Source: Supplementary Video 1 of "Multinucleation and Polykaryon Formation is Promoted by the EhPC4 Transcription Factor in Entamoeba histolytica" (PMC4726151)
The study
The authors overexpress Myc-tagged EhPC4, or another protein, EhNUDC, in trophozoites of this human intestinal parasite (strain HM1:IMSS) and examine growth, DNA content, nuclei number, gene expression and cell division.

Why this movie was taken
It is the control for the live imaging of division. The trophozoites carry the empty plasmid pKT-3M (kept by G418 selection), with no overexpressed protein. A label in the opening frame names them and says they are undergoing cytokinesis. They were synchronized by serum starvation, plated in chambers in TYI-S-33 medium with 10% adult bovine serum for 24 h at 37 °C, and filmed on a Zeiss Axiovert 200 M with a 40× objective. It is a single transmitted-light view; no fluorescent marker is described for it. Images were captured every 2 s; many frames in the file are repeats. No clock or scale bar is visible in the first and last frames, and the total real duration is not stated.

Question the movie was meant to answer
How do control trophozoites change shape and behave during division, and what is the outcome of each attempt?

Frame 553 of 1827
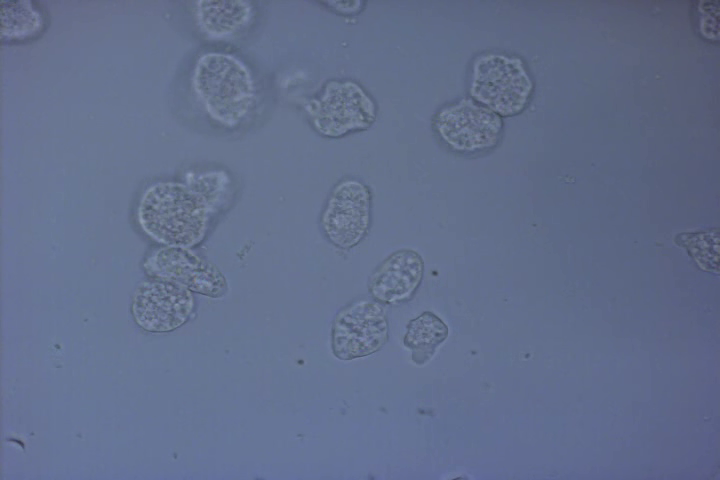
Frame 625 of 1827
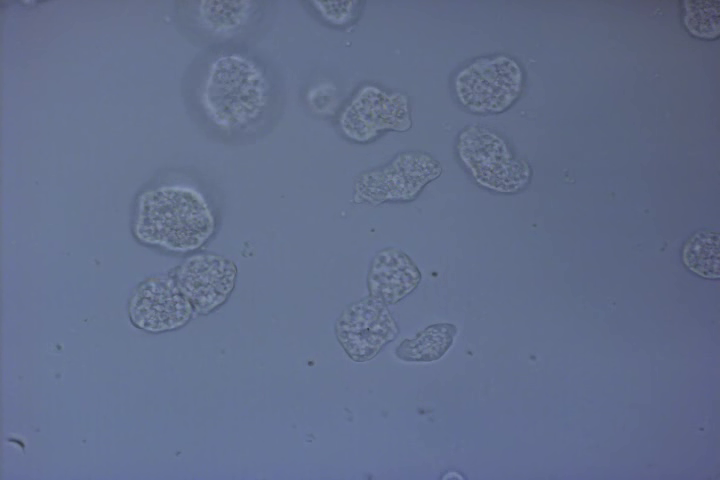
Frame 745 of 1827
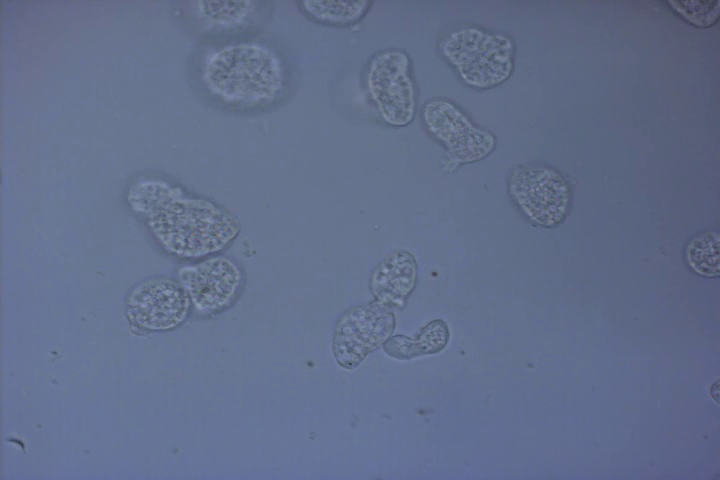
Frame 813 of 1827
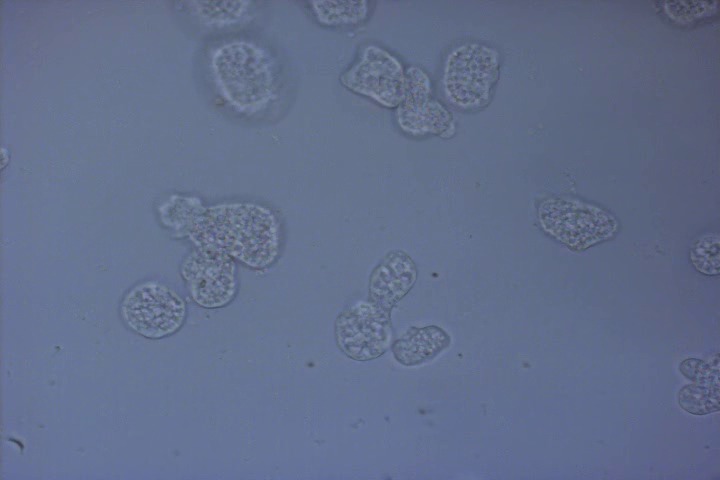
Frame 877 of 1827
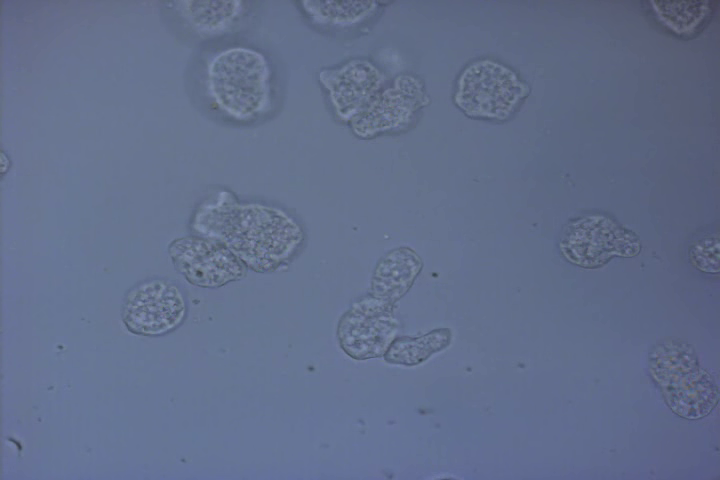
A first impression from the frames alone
A near-closed bridge reopens, fills with endoplasm, then closes again and snaps. The neck narrows almost to a point near 553, is a short granular neck again by 625, and is thick and vacuolated by 1001. It turns pale by 1169 and is gone by 1417. If the neck was a cytokinetic bridge, near-complete ingression was reversible and a second attempt succeeded in the same pair. Abandoned divisions are known in this amoeba, but a relapse followed by success within one attempt is less often considered. A contact that relaxed and tightened again would look similar.

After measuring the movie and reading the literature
Dividing amoeba's closing neck widens, then finally breaks
In the one control amoeba pair followed, the neck between the two halves tightened, widened again with granular contents for several minutes, then thinned to a thread and snapped, though the film cannot prove that the halves stayed joined inside throughout.

Entamoeba histolytica finishes division by pulling its halves apart until a thin cytoplasmic bridge breaks. The claim is that one control pair nearly closed its neck, reopened it, and then divided. The decisive test, exchange of a cytosolic marker between the halves, cannot be run on this unlabelled film, so inner continuity is untested.

The shape change was seen in one of one control pair followed. The interface falls from 38 px (465-490) to 20 px (505-557, range 18-22), rises to 35 px (617-660) and 45 px (965-1020), then falls to 12 px (1331-1413) before the bodies part at 1417. Halo inflates these values, and a second, noisy width method did not reproduce the sequence. The first reader overstated the closure: averaged images show a short pale wedge, not a point. At about 1033-1097 the reopened neck looks like a granule-filled tube; by 1313 it is a thread with a dark dot, which vanishes within one image step.

Was it one bridge throughout? Probably. No visible medium separates the bodies before 1417, though touching cells could look the same. A dark rim crosses the junction at 505-557, the sign proposed as a refutation, but the late pale bridge also meets such a rim while still attached. Sealing with re-fusion, or adhering cells with overlapping edges, remain possible. Body areas and a candidate granule settled nothing.

In movie 3, labelled EhNUDC, one pair shows a similar sequence by eye: pinched at 391-412, granules in the neck by 433-463, a thread, then breakage by 865. Automatic width did not resolve that pinch. In movie 2 the bridge shortens and lengthens without clear refilling.

The paper describes controls as an orderly furrow, bridge and break, and reserves 'several attempts' for EhPC4 cells. Yet its control row in Fig 3G is this pair, with a wider neck at 100 s than at 0 s; the row starts just after the first narrowing. The widening is printed but not described.

Reversible bridges are established: in PMC2659751, 8 of 40 divisions ended with the bridge contracting and the halves reuniting. What is left as new is success after relapse, in one control pair and, by eye, one overexpressing pair. The cause, including any role of the small neighbouring cell, is untested. Its use is a caution for scoring short recordings; counting relapses over many divisions would show whether it is common.

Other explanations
1) The halves had sealed or separated by 505-557 and re-fused: about 0.15. For: the dark rim. Against: no visible gap; the paper reports no fusion events. In movie 3, cells apart after 865 meet and look merged at 1351-1405; fusion was not tested there.

2) Adhering cells with overlapping edges and no cytoplasmic bridge: about 0.2. For: the start of the attempt was not filmed, the field is crowded, and bright lobes at 561-589 and 805-1017 could mimic filling. Against: the concave granular tube, its progressive clearing, the final thread.

3) Focus, segmentation or repeated-frame artefact: about 0.05. A fixed speck beside the pair stays sharp and in place, and repeats only hold an image.

Not exclusive: the small third cell lies in the cleft until about 500 and leaves by about 530, so it may have helped cause the first narrowing. Cause cannot be tested from one event.

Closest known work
PMC2659751 (opened at the relevant passages; its videos not seen) is the nearest. In E. histolytica, 18 of 40 divisions severed the bridge independently, 14 of 40 with helper cells, and in 8 of 40 the bridge grew long and thin, contracted, and the halves fused undivided. Same: a reversible bridge in unmanipulated cells. Left as new: relapse followed by breakage in the same pair, in one control pair.

PMC4726151 (source, opened): repeated attempts in EhPC4 cells, mostly failing.

Abstract snippets only: PMC5735089, detached Dictyostelium cells furrow but fail final abscission. PMC6702736, detached fibroblasts that later divide by cytofission after re-adhesion, a delayed second route. PMC6079502, cell fusion in encysting E. invadens, relevant to the re-fusion rival.

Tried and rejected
Straightened-strip width and axis kymograph: noisy, does not support the sequence; not used. Dark granule as a tracer across the neck: spots exist at both places at 561-573, so it is not one traceable granule. Body areas as evidence of flow: inconclusive. Movie 3 watershed width: lost the cell. Movie 3 halo-to-halo width: does not resolve the pinch at 379-412, and reads 2.5 px wrongly off the neck in some late frames. Rim as proof of a seal: rejected, since it also occurs at the later attached bridge. Searches found no report of relapse then success in Entamoeba; they reach only open papers' titles and abstracts.

